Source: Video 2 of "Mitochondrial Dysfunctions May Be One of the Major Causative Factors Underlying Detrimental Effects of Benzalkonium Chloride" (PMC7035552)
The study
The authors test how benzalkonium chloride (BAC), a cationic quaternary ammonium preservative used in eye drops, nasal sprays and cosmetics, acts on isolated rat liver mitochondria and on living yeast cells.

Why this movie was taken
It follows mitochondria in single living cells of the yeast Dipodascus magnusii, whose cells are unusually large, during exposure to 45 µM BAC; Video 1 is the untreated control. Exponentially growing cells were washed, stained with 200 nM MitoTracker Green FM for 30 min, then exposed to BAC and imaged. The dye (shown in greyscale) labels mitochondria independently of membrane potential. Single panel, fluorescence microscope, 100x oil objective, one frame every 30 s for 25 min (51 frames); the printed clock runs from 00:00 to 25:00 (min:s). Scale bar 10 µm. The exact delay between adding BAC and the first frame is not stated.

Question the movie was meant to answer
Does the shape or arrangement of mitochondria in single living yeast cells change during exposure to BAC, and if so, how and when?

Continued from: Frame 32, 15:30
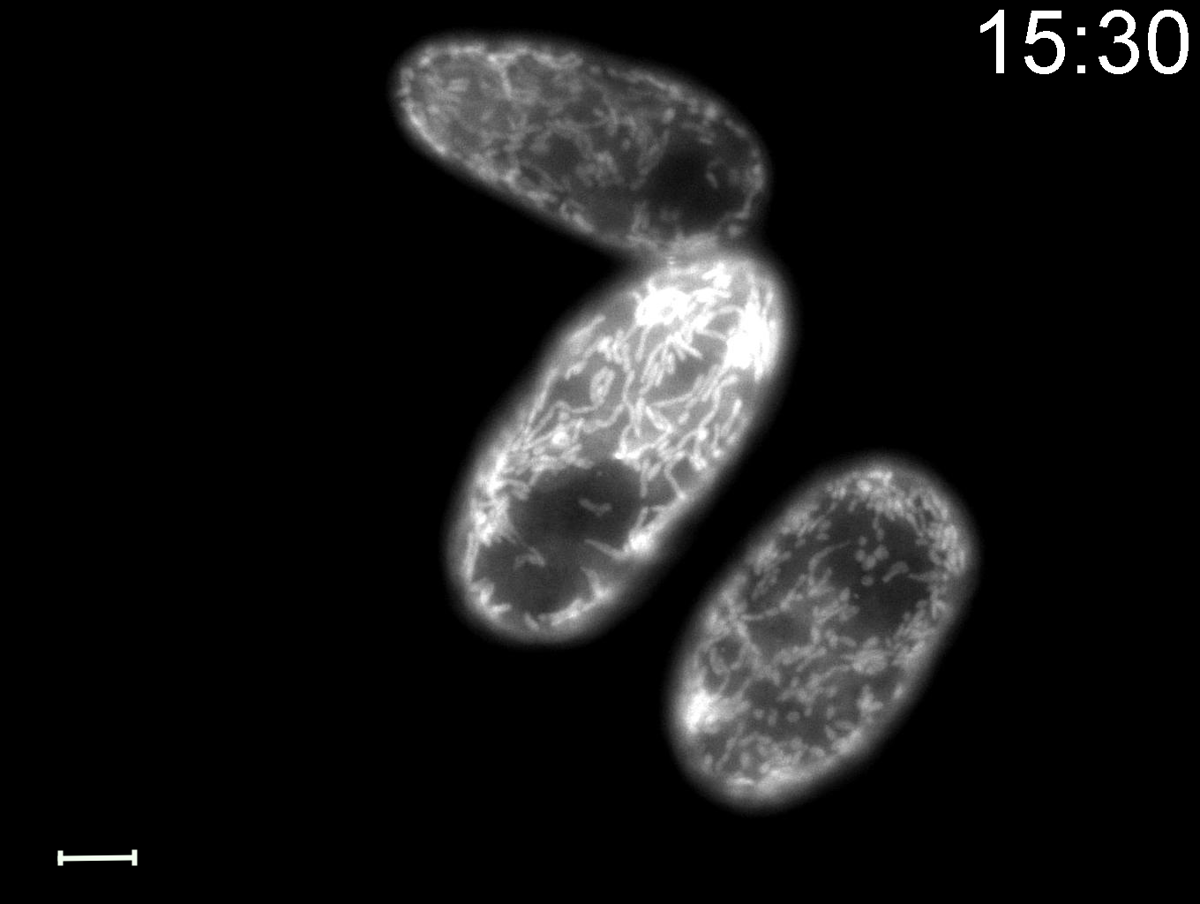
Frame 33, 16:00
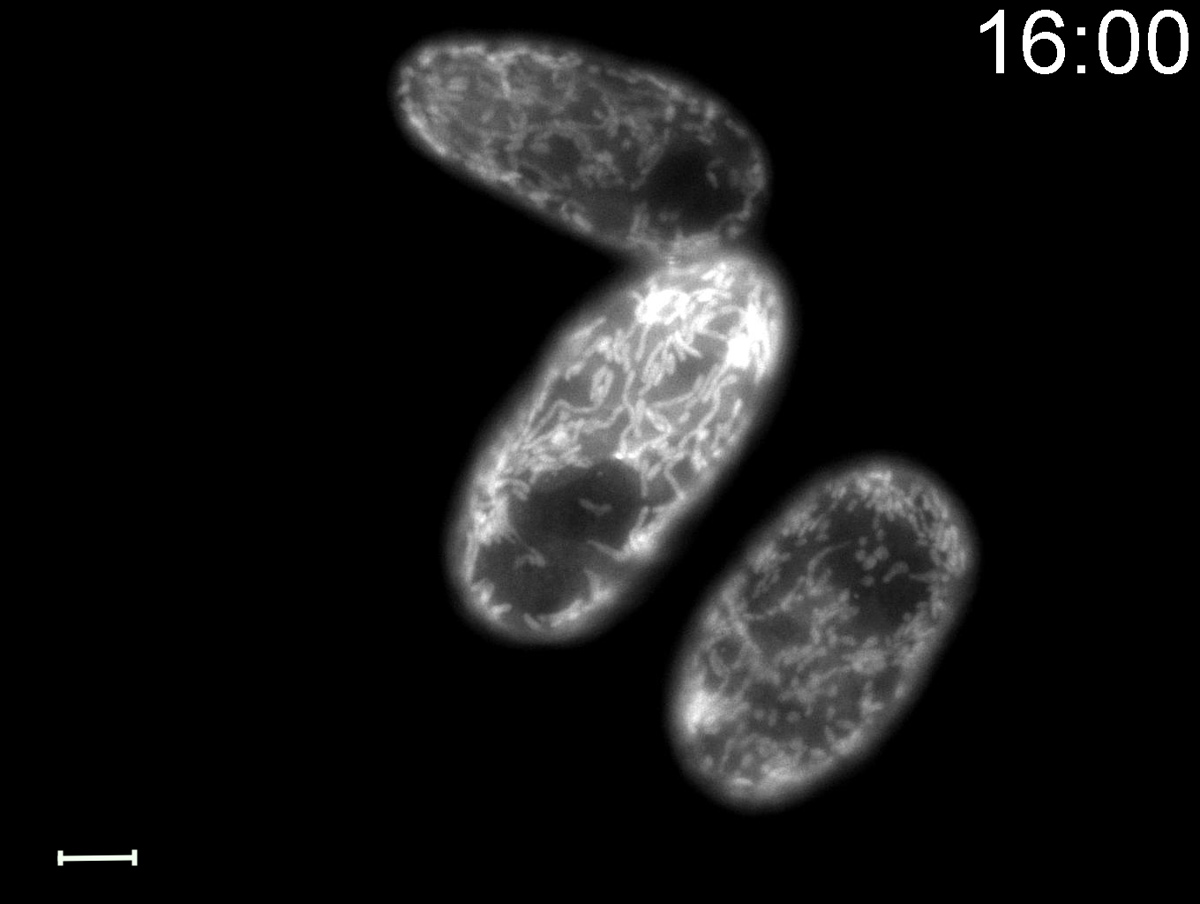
The mitochondria stay almost fixed for another 30 s, with no clear division, fusion or swelling. Even the smallest pieces hold still. In the separate cell, the cluster of dot-like mitochondria beside the unlabelled space keeps the same spacing dot by dot, and in the middle cell the short rod over the probable vacuole keeps both its place and its bent shape.

This sharpens the earlier slowdown reading. Loss of motor-driven transport alone should still leave small, free fragments jostling, so the pieces are probably also tethered to the cortex or vacuole surface, or held in stiffened cytoplasm. In budding yeast, energy depletion can acidify and stiffen the cytoplasm, and BAC-impaired respiration could act this way, but neither ATP nor pH is measured here.

The middle cell's ring and branched tubules persist beside the separate cell's fragments, so the difference between cells remains. The slight dimming spans all three cells, so it does not by itself indicate mitochondrial loss.

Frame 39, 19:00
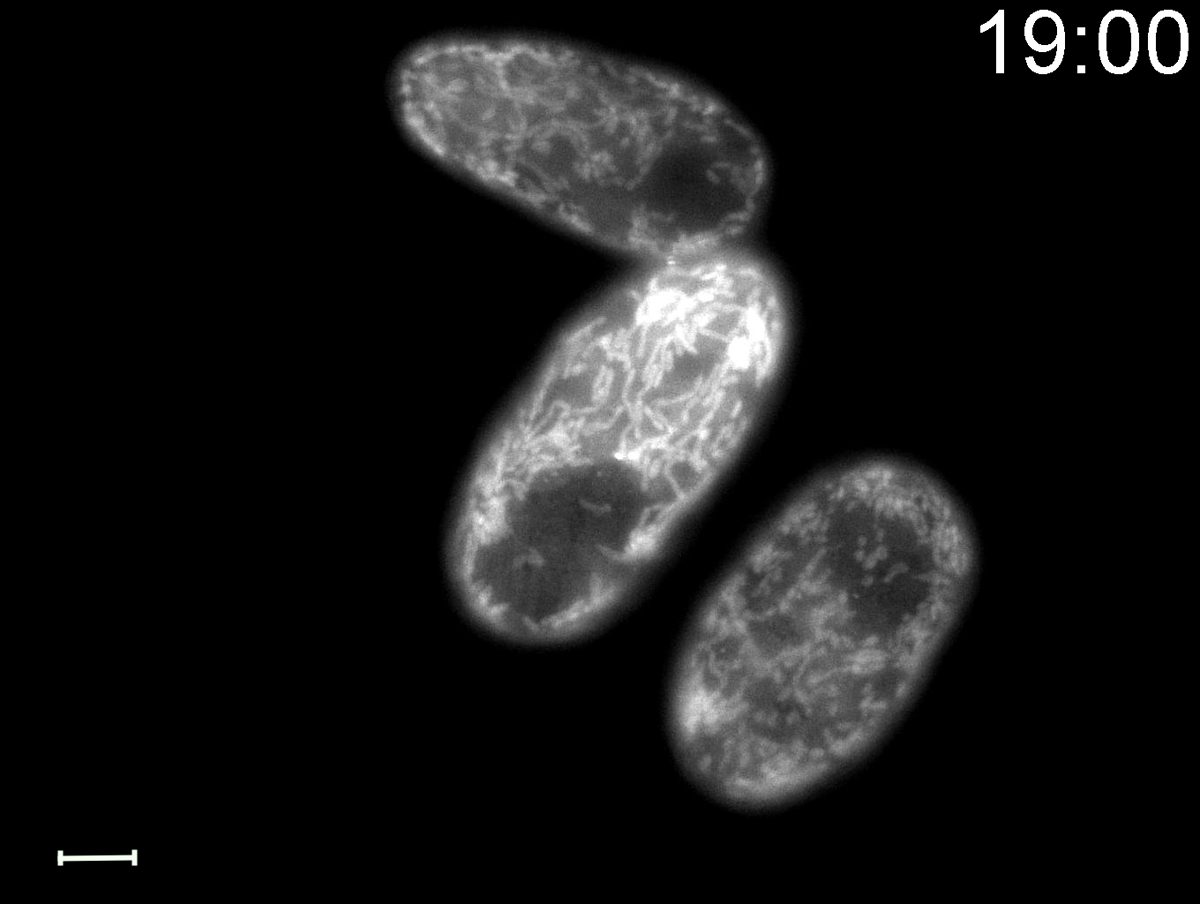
The mitochondria remain almost immobile for three more minutes, but in all three cells they begin to stand out less as diffuse signal rises in the cytoplasm and the dark spaces. The mitochondria keep their width, so focus loss alone is a poor explanation. Dye may be leaving mitochondria, or bleaching may dim them against a steadier cellular background; brightness alone cannot decide.

There is no clear wave of division or swelling. The rod over the middle cell's probable vacuole and the forked remnant keep their places, and the separate cell's dots keep their spacing. Such lasting immobility fits tethering or a stiffened, energy-poor cytoplasm, though neither is measured.

At the sparsely filled end, the fine thread from the side cluster to the forked remnant fades from view, and the border between the two unlabelled spaces becomes hard to see. The darker space brightens until it matches its neighbour, so the border can vanish without the vacuoles merging. In the separate cell, a curved filament beside the dots also fades.

The upper cell now shows curved, thread-like mitochondria along with rods, which weakens the earlier suggestion that its filaments had fragmented into dots. The middle cell's dense half still holds its ring and branched tubules, so fragmentation remains partial and differs between cells.

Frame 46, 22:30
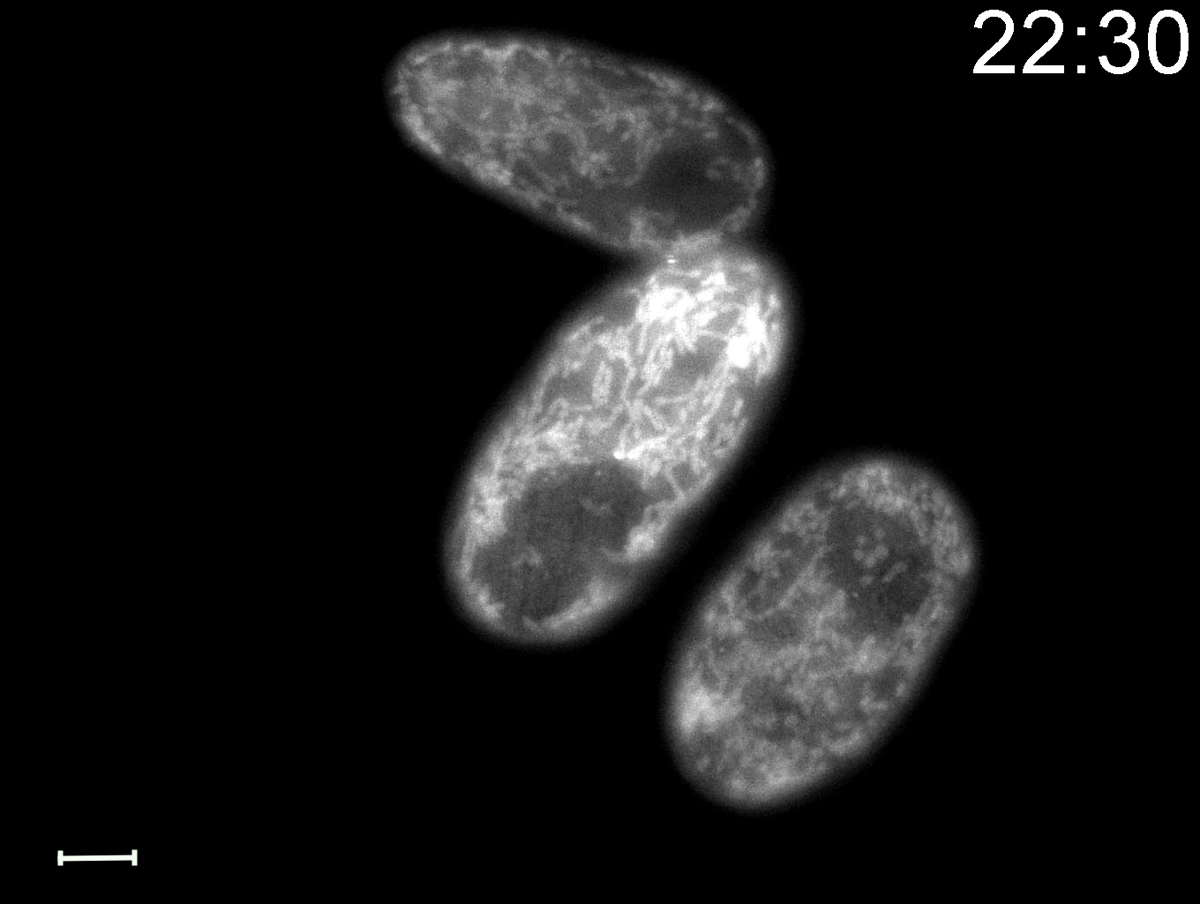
The mitochondria stay nearly immobile for another three and a half minutes, and the partly fragmented state neither spreads quickly nor reverses. The middle cell keeps its ring, long tubules and branch points, so most of that network still resists division. Even its loosest piece, the small rod over the probable vacuole, keeps its place and its shallow V shape, which fits a tethered mitochondrion or a stiff surrounding.

In the separate cell, the mitochondria over the dark space stay as separate dots and short rods. A long, curved strand gradually becomes clearer nearby. It could be aligned rods, limited fusion or a tubule entering focus, so fragmentation there is not shown to be complete.

Mitochondria go on losing contrast against the cytoplasm in all three cells, and the dark spaces fill with diffuse signal as well. Their width does not increase, so defocus is not enough to explain this. Dye released from damaged or depolarised mitochondria would do it; so would bleaching of mitochondria against a steadier background. MitoTracker Green is usually treated as independent of membrane potential, yet potential and redox changes can alter its staining (PMC12213397). The cell outlines remain intact, with no sign of lysis.

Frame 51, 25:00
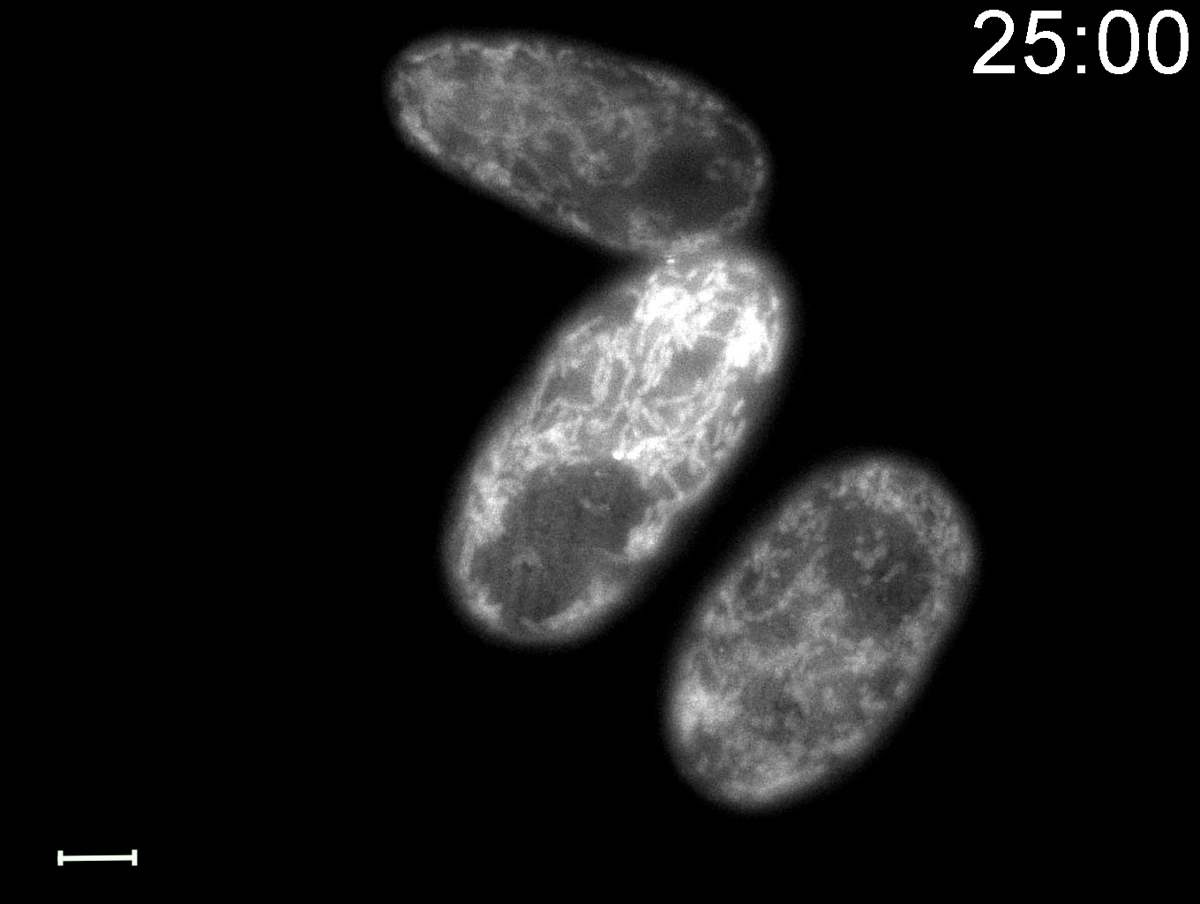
The recording ends with the mitochondria still nearly immobile and only partly fragmented, with no late wave of division, refusion or obvious swelling. Local displacement averages about 0.1 µm over two minutes, close to the smallest shift that can be resolved. The middle cell keeps its ring, branched tubules and parallel rods. The small rod over its probable vacuole keeps its place and V shape. The fine thread that once joined the forked remnant to the side cluster does not come back, so it was lost, moved out of focus for good, or is hidden by the diffuse signal; the strand from the opposite flank remains, short and faint.

In the separate cell, the dots and short rods over the dark space persist with only slight shifts in spacing. The loss of contrast between mitochondria and cytoplasm nears a plateau. Over 25 min, the cells show early, uneven fragmentation, a gradual loss of movement, and then a rise in diffuse signal. BAC-impaired energy supply could link them by limiting fusion and transport and letting dye escape, but proving that needs measurements of membrane potential or ATP. The intact outlines give no sign of lysis, but they do not prove viability.

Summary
In yeasts, mitochondrial form reflects a balance between fusion and Dnm1-driven fission, with the cytoskeleton and tethers setting position. At 00:00 the upper and middle cells hold mostly long, thin filaments, and the separate cell shorter ones. A forked tubule in the middle cell probably divides by 02:00, when a focus change also reveals many short rods in the separate cell. The middle cell then fragments piecemeal, shedding a bead and a stub by about 08:30, but keeps a ring and branched tubules; the upper cell is harder to read. Movement declines gradually: local displacement over two minutes falls from about 0.4 µm at 06:00 to 0.2 µm near 15:00 and 0.1 µm at the end. Unlabelled spaces, probably vacuoles, become clearer until 16:00. From then on diffuse signal rises in cytoplasm and spaces, and mitochondria lose contrast in all three cells without becoming wider, so defocus alone does not explain it. BAC, a lipophilic cation, could impair respiration and so limit fusion and transport, but no energy measurement here tests that.

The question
Yes for movement and contrast, partly for shape. The untreated cells of Video 1 keep rearranging throughout, with displacement near 0.7 µm over two minutes at start and end (focus shifts included), and still hold long tubules at 25:00. So the progressive arrest is specific to the BAC recording. Fragmentation is less clear in time: segments in the separate cell are already short at 02:00, about 3–4 µm against 5–6.5 µm in one comparable control cell, and shorten little afterwards, so much of it may precede the sharp frames. Visible cuts fall between 02:00 and 09:00, arrest is nearly complete by about 16:00, and contrast loss follows. The control also contains some short rods and rings. Three cells per movie, one shifting focal plane, and an unstated delay after BAC limit the answer.

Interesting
1. Diffuse signal rises after 16:00 while mitochondria keep their width. Dye may leave damaged or depolarised mitochondria, or bleaching may expose a steadier background. Untreated cells lose contrast when focus drifts but largely regain it, which argues against bleaching alone. Sure of the change, unsure of the cause, because display scaling may vary. Test with a matrix-targeted fluorescent protein, a potential dye and an unstained BAC control.

2. Small mitochondria stay put over probable vacuoles as movement fades in every cell. They may be tethered, or held in stiffened, energy-poor cytoplasm; in budding yeast, energy depletion arrests organelles far more than loss of actin does tracer particles (PMC4850707). Confident of the immobility, unsure of the cause. Test by tracking inert particles, with ATP and pH sensors and BAC washout.

3. Unlabelled spaces clear and round up in all three cells by 15:00. The later loss of the border between two of them need not be fusion, since the darker one simply brightens to match. Vacuole swelling under membrane stress is a guess. In the same yeast, an oxidant causes gradual fragmentation that follows mitochondrial oxidative stress (PMC7830518), so BAC might act similarly. Test with FM4-64, z-stacks and an antioxidant.

